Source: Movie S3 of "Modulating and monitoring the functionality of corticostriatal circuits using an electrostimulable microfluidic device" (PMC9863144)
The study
The authors build a PDMS microfluidic device with holes for stimulating electrodes. Primary rat cortical and striatal neurons are plated on opposite sides; their neurites grow through thin microchannels towards a central synapse canal. Live imaging with fluorescent indicators is used to test the device.

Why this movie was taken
It belongs to the synaptic transmission tests. Cortical neurons were electroporated with vGlut1-pHluorin-mCherry (label "vG-pH-mCh_100AP") before plating and imaged at 14-21 days in vitro, at 30 °C, with CNQX and AP5 in the buffer. pHluorin sits on the luminal side of a synaptic vesicle protein and is dim at acidic pH, brighter at neutral pH. One panel, pseudocoloured, apparently by intensity (dark blue low, yellow high). Dashed lines appear to outline the vertical synapse canal and side microchannels; which side is cortical is not marked. Field stimulation: 100 action potentials; onset and train frequency are not given. pHluorin images were acquired at 2 Hz; playback rate relative to real time is not stated. No clock or scale bar is visible in the frames checked.

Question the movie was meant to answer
Does vGlut1-pHluorin fluorescence change around electrical stimulation, and if so where and with what time course?

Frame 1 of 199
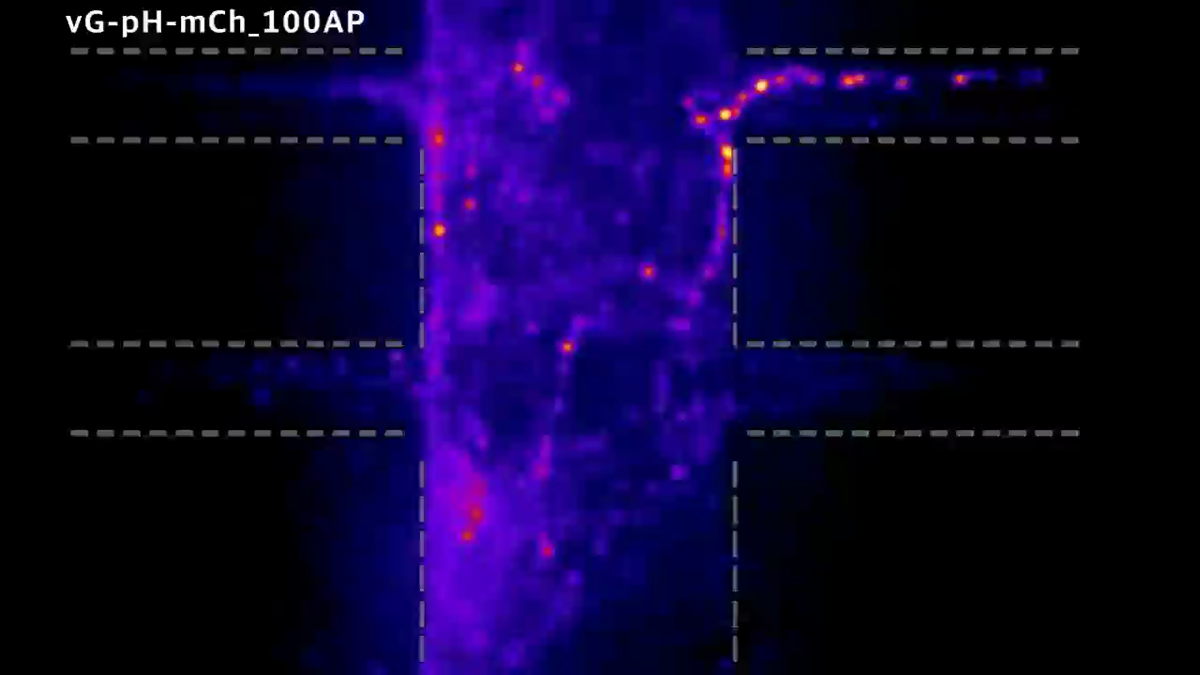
Cortical axons expressing vGlut1-pHluorin, the transporter that loads glutamate into synaptic vesicles, have grown through a microchannel into the synapse canal, where cortical and striatal neurites can meet. In resting terminals, the proton pump keeps the vesicle lumen acidic, so luminal pHluorin is quenched. Known physiology predicts that each action potential opens presynaptic calcium channels, vesicles fuse, and the pHluorin brightens at extracellular pH; endocytosis and reacidification then dim it over seconds to tens of seconds. The 100 action potentials should therefore test whether these terminals release and recycle vesicles. CNQX and AP5 block AMPA and NMDA receptors, limiting recurrent excitation, so a response should mostly reflect directly evoked firing.

The axons are probably at rest, though a single frame cannot prove it. One thin process carries beads of signal along a microchannel, bends at its mouth and continues along the canal wall, as expected of an axon with en passant boutons; other puncta are scattered through the canal. Their baseline glow probably combines transporter stranded on the plasma membrane with incompletely quenched vesicular pool, so bright spots need not be releasing. The haze along the opposite wall is probably out-of-focus neurites or autofluorescence. Postsynaptic partners are unlabelled, so contact with striatal cells cannot be judged.

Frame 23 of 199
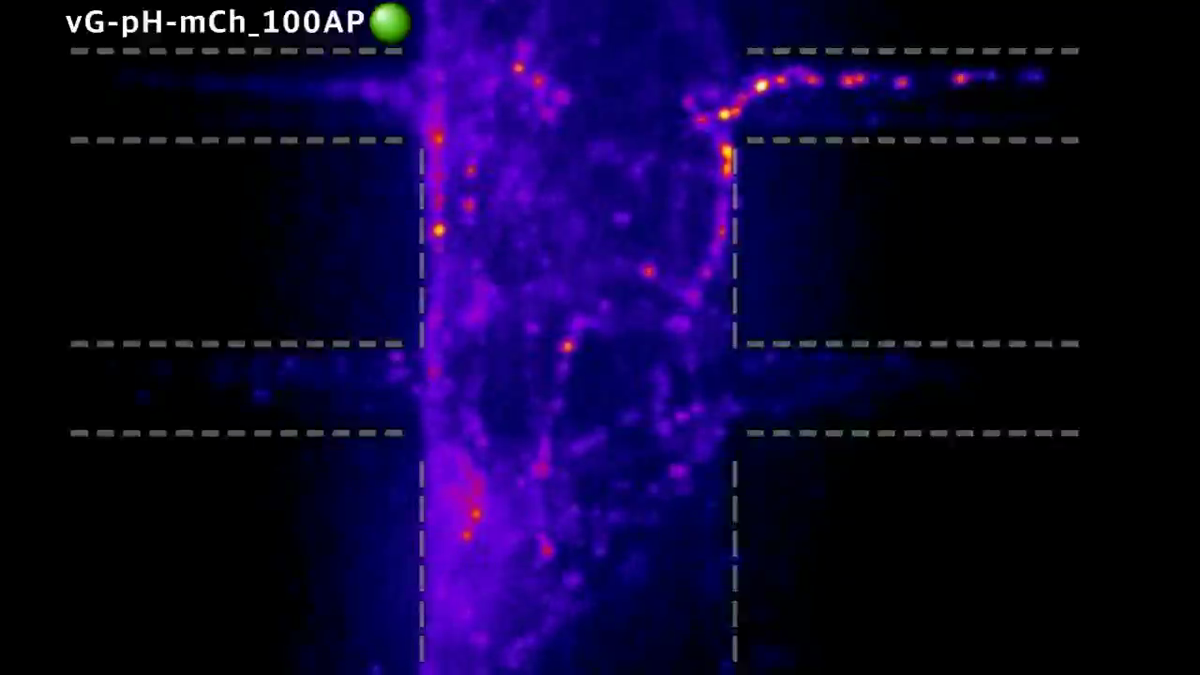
The axons stay at rest through the first 20 frames, and a set of terminals then probably begins to release. Through that baseline, about 10 s at 2 Hz, most canal puncta keep nearly constant vGlut1-pHluorin brightness, so any spontaneous fusion is probably small or balanced by retrieval and reacidification. A few bright beads of the upper axon waver together, some dimming while neighbours brighten, which fits a tiny sideways shift better than activity. This supports the earlier reading of rest, with CNQX and AP5 limiting network-driven firing.

At frame 21 a round marker appears beside the label, probably signalling the start of the 100-action-potential train. From that same frame, small, previously faint puncta in the canal near the mouth of the lower microchannel brighten modestly, while the brightest boutons on the upper axon barely change by frame 23. Dim terminals gaining signal fits vesicles fusing and exposing quenched pHluorin to neutral pH. The picture also sharpens around frame 20, possibly from video compression, so only a continued rise at these puncta would establish release.

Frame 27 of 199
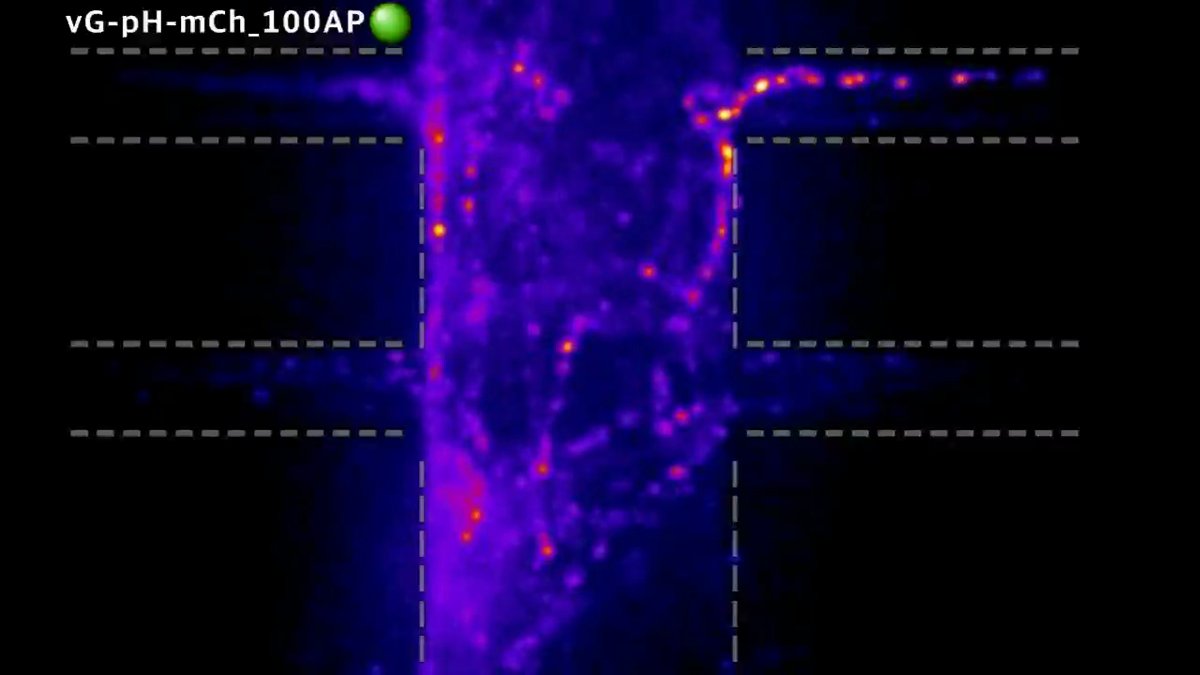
Terminals in the canal are now probably releasing glutamate vesicles faster than they can retrieve and reacidify them. With the stimulus marker still showing, vGlut1-pHluorin climbs step by step in the puncta near the mouth of the lower microchannel, which have roughly doubled since rest, where the beaded axon leaves the wall and, more weakly, in a bouton deeper in the canal. This continued rise meets the test set earlier and makes compression an unlikely sole cause. A focus shift is also unlikely, because many neighbouring puncta and the haze stay nearly constant.

The gradual climb fits a train in which successive action potentials let in calcium and add newly fused vesicles to the exposed pool. If each frame is one 2 Hz acquisition, this interval lasts about 2 s.

The upper axon begins to take part too. Its beads along the canal wall gain clearly, and the bright bouton at the channel mouth gains slightly. A small added signal is easily missed by eye on a site that already glows strongly, so a bright terminal need not be a silent one.

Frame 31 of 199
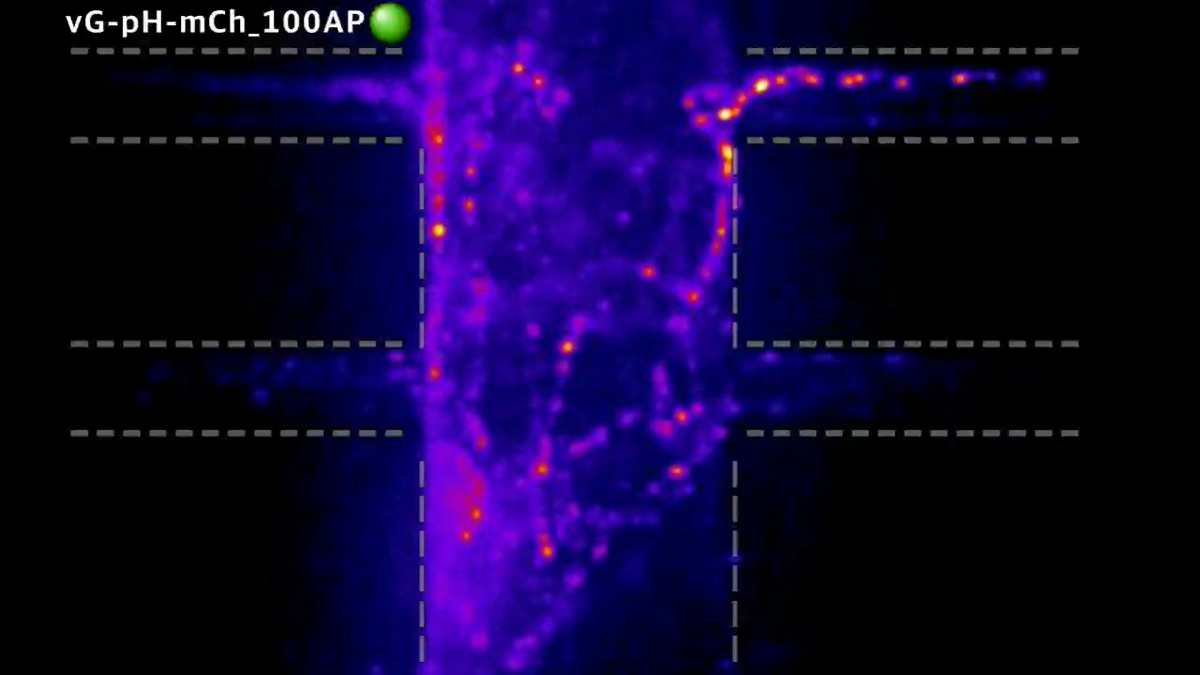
Release still outpaces retrieval, and more terminals now contribute. vGlut1-pHluorin keeps rising at the canal boutons near the lower microchannel mouth and where the beaded axon leaves the wall. Faint puncta beside the opposite wall, the bright spot on that wall, a chain of beads in the lower canal and faint beads inside the lower microchannel also gain signal, while the deeper bouton nearest the centre gains only a little. The upper axon's bright bouton at the channel mouth has now risen clearly, by roughly a sixth. The response is therefore spread along axons in both canal and channel, and its unequal size probably reflects different release probability and vesicle supply.

An elongated stretch of neurite between puncta brightens too. It may hold closely spaced boutons, or newly exposed transporter may be spreading along the axonal membrane; these frames cannot separate the two.

No terminal clearly dims, so net reacidification is not yet visible. At 2 Hz the climb has lasted about 5 s since the marker appeared. If the climb tracks the train, 100 action potentials imply 20 Hz or slower.

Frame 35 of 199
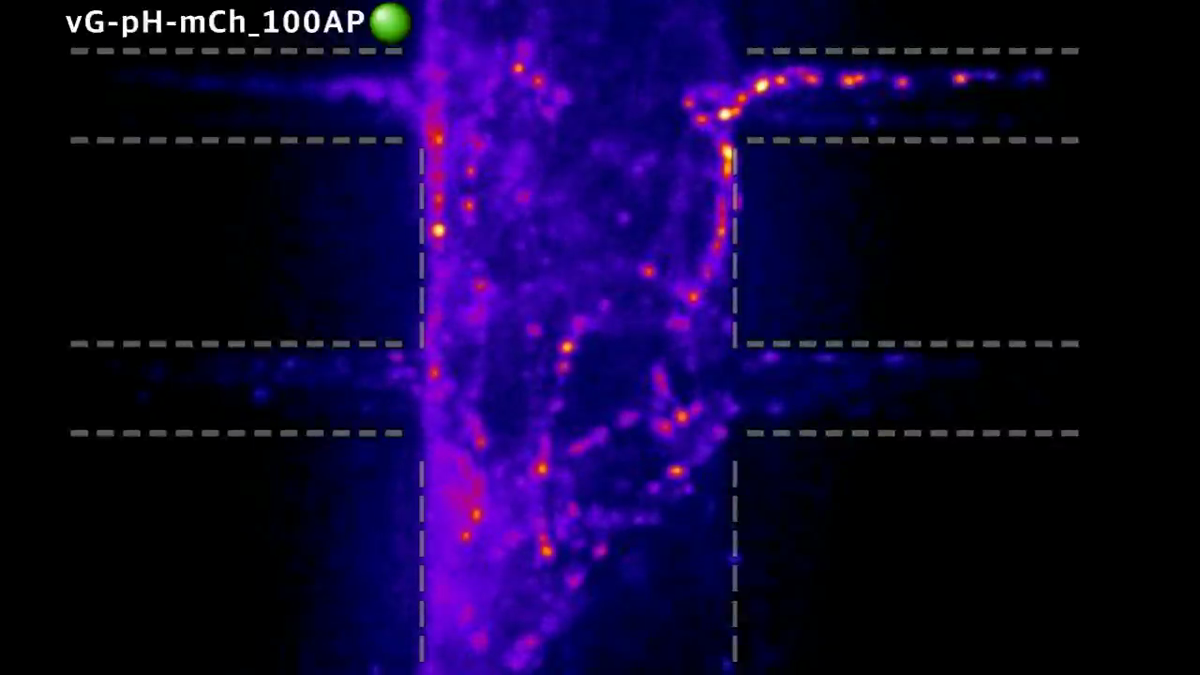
The terminals keep adding vGlut1-pHluorin to their surface at an undiminished rate, so exocytosis still outpaces retrieval and reacidification. The boutons near the lower microchannel mouth, the bouton deeper in the canal, several beads in the lower canal and the bright spot on the opposite wall all gain at least as much over these frames as over the previous four, while staying in place. This fits fusion within fixed boutons rather than vesicle clusters arriving along the axon. The steady climb gives no sign that supply is running down: vesicles probably keep being recruited as the readily releasable ones are spent, but the movie cannot distinguish these pools.

The elongated neurite stretches also brighten without visibly lengthening, so lateral escape of transporter along the membrane remains unproven. The upper axon's boutons keep gaining too, more modestly for their brightness.

No terminal clearly dims. At 2 Hz the climb has lasted about 7 s; if it tracks the train, the firing rate was roughly 14 Hz or less.

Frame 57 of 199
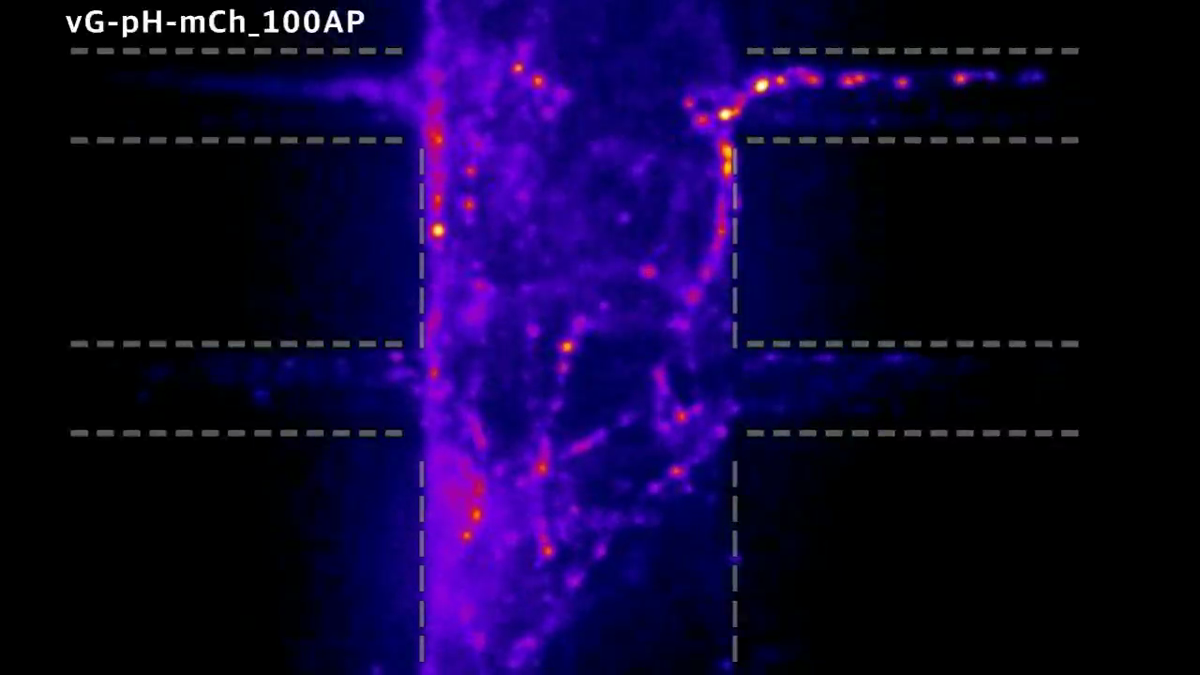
The terminals have passed the turning point: retrieval and reacidification now outpace release. Boutons across the canal climb in an almost straight line to a peak at about frame 40, then dim gradually; by frame 57 the responders keep on average just under 60% of their gain. They fade in place, as expected if vGlut1-pHluorin is re-internalised locally and proton pumps quench it again. Bleaching or defocus alone fits poorly, because a few bright puncta that barely responded hold nearly steady.

Dimming starts while the marker is still showing; it disappears after frame 51. The marker probably outlasts the train: it stays for 31 frames here and equally long in the companion recordings of only 10 action potentials. A sharp turn after a straight climb suggests that firing stopped near frame 40. At 2 Hz that is about 10 s, matching 100 action potentials at 10 Hz, as used with this reporter in a closely similar assay [PMC13188822].

The fall is slower than an abrupt switch-off. Boutons differ: the deeper one has already lost about two thirds of its gain, while the bright spot on the opposite wall peaks slightly later and keeps most of its gain.

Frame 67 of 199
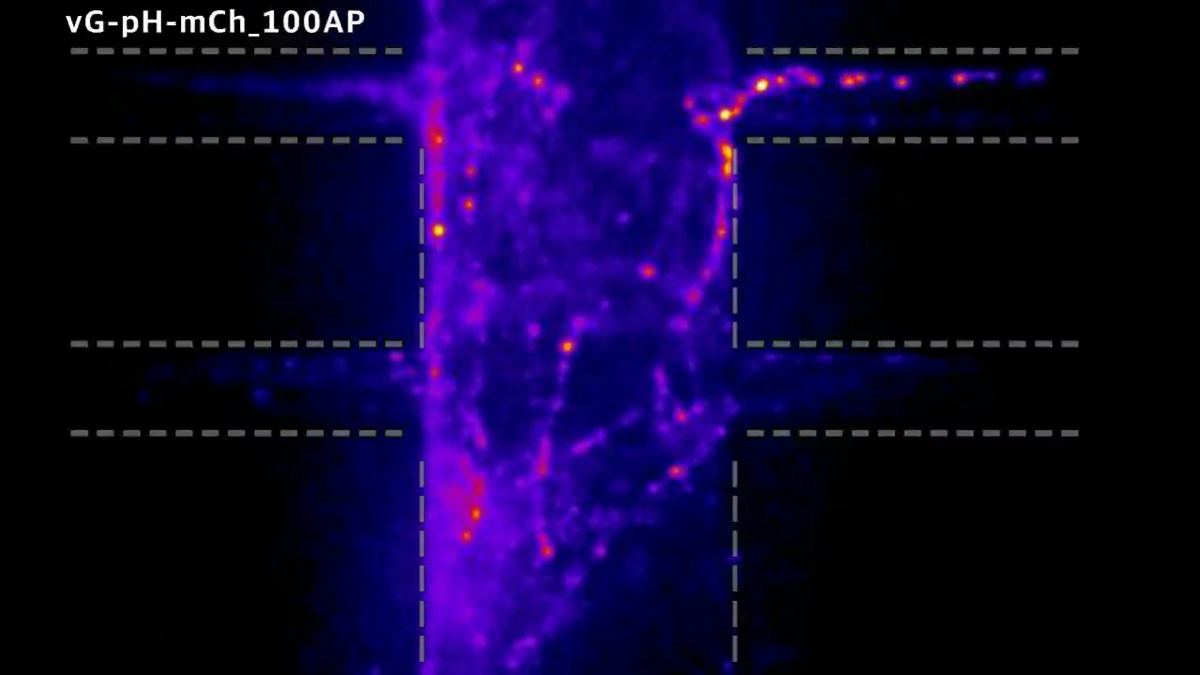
With the stimulus marker gone, the terminals are probably in the recovery phase, retrieving and reacidifying vesicles with little evoked release to oppose it. vGlut1-pHluorin keeps fading in the boutons near the lower microchannel mouth, in the junction bouton lower in the canal and in the small bead below the deeper bouton, and responders keep on average a little under 40% of their gain. If frames match 2 Hz acquisitions, about 14 s have passed since the peak. In other neurons endocytosis after a train takes longer than reacidification and sets this pace [PMC8752090], but the movie cannot separate the two steps.

The elongated neurite stretches also dim, and their flanks do not visibly brighten. This favours local retrieval, although thinly spread transporter could escape detection. The bright spot on the opposite wall and the upper axon's bouton at the channel mouth now lose much of their gain as well, so bright terminals recycle too. The deeper bouton fades only slightly here because it had already lost most of its gain. A few non-responding puncta remain nearly steady, so general bleaching is still unlikely to explain the fading.

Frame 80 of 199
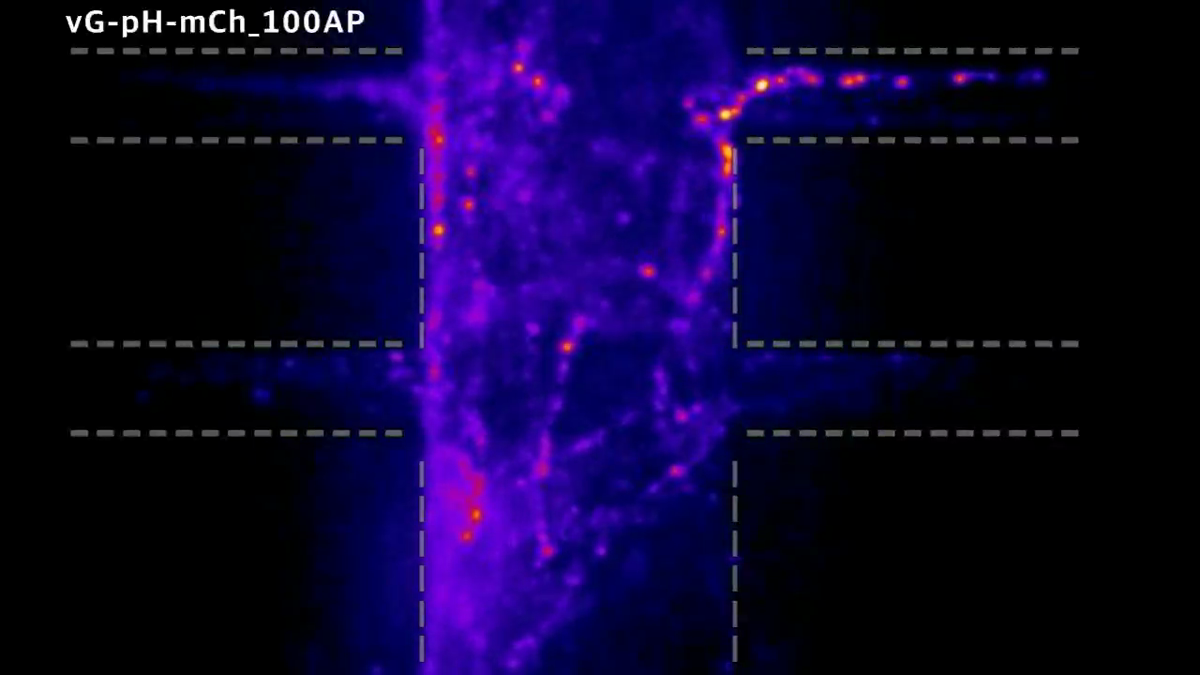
The terminals are still slowly retrieving and reacidifying vesicles, and no new round of release is visible. vGlut1-pHluorin keeps fading in place at the two boutons near the lower microchannel mouth, the junction bouton lower in the canal, the neurite stretches between them and the bead where the axon leaves the wall. At 2 Hz, about 20 s have passed since the peak and responders keep on average about a fifth of their gain. The per-frame loss is now small, as expected when fewer exposed transporters remain to be retrieved.

Boutons finish at different times. The deeper bouton, the junction bouton and a bead low in the canal are already back near their resting level, while the two boutons near the lower microchannel mouth still hold a quarter to a third of their gain. The bright spot on the opposite wall, a strong responder, and the upper axon's bouton at the channel mouth have slipped slightly below their resting level. Mild photobleaching of transporter stranded at the surface could cause that, as could retrieval of some transporter that was already exposed at rest. The larger fall, confined to responding boutons, still points mainly to vesicle recycling.

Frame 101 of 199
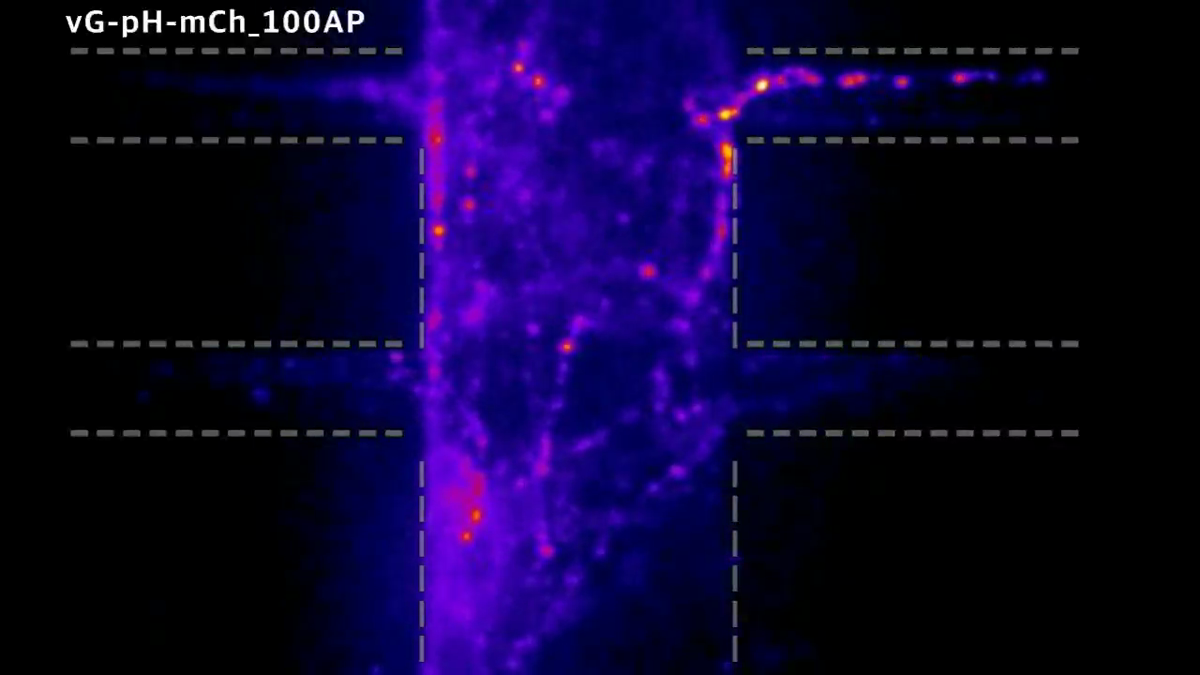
The terminals are nearing the end of vesicle recovery: most of the transporter exposed by the train has probably been taken back in and re-quenched. Responders keep on average about 13% of their gain at frame 91 and 7% at frame 101, with the two boutons near the lower microchannel mouth among the last to settle. A fall that flattens fits retrieval slowing as its surface cargo runs out. The decay has a time constant of about 12 s at 2 Hz, close to the 14 s measured for vGlut1-pHluorin after 100 action potentials at 30 °C in hippocampal neurons [PMC13188822]. That agreement also supports reading each frame as one 2 Hz acquisition.

These boutons stay visible in place, so the sites persist while their extra signal disappears. Because the faint ones return almost exactly to their resting level, recycling rather than bleaching is the main cause. The bright spot on the opposite wall and the upper axon's bouton at the channel mouth sit below their starting level, which leaves room for some bleaching. No new release appears.

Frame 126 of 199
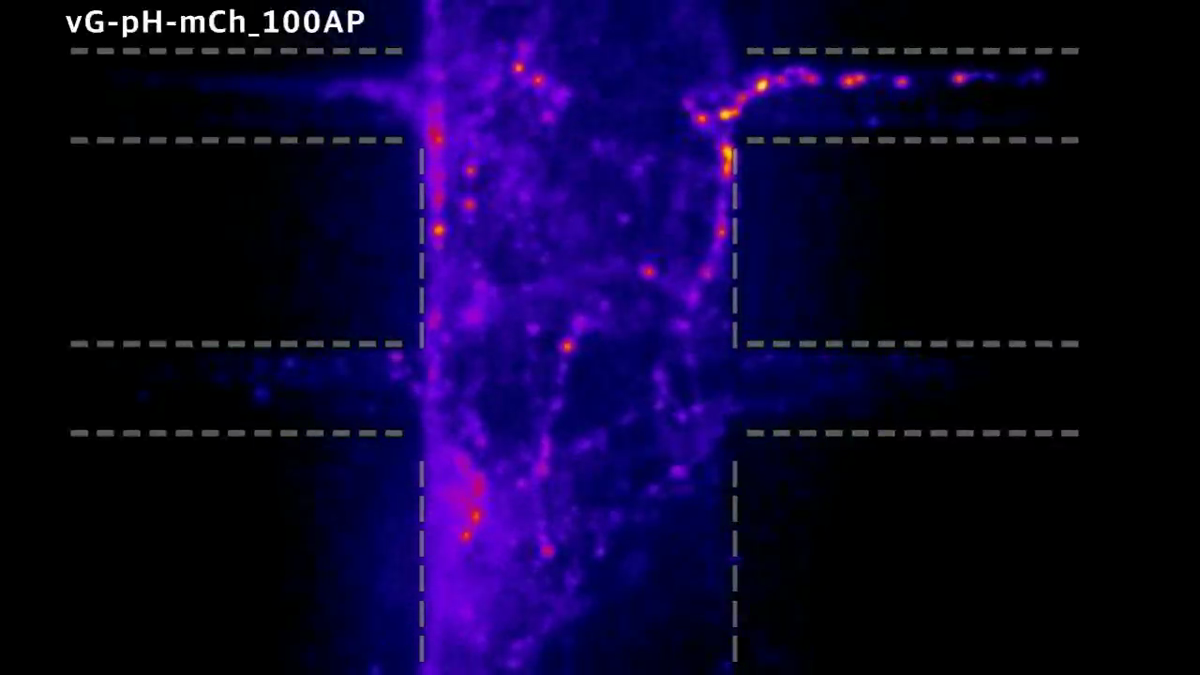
The terminals have settled close to a steady state, with any remaining retrieval and reacidification now too slow to follow by eye. The boutons near the lower microchannel mouth and the junction bouton lower in the canal lose at most a trace of vGlut1-pHluorin, while the deeper bouton and the upper axon's brightest boutons stay nearly level. At 2 Hz this adds about 12 s, reaching roughly 43 s after the peak, and supports the earlier view that most of the recovery was over by about frame 91. The last slight loss could be slow endocytosis or mild bleaching.

No bouton rebrightens, so there is no sign of a second train or of large delayed or spontaneous release. The remaining glow probably reflects resting surface transporter plus incompletely quenched vesicles; a brief acid wash could test the surface share. Requenching shows that the transporter is back in an acidic compartment, not that vesicles have refilled with glutamate or are ready to fuse again.

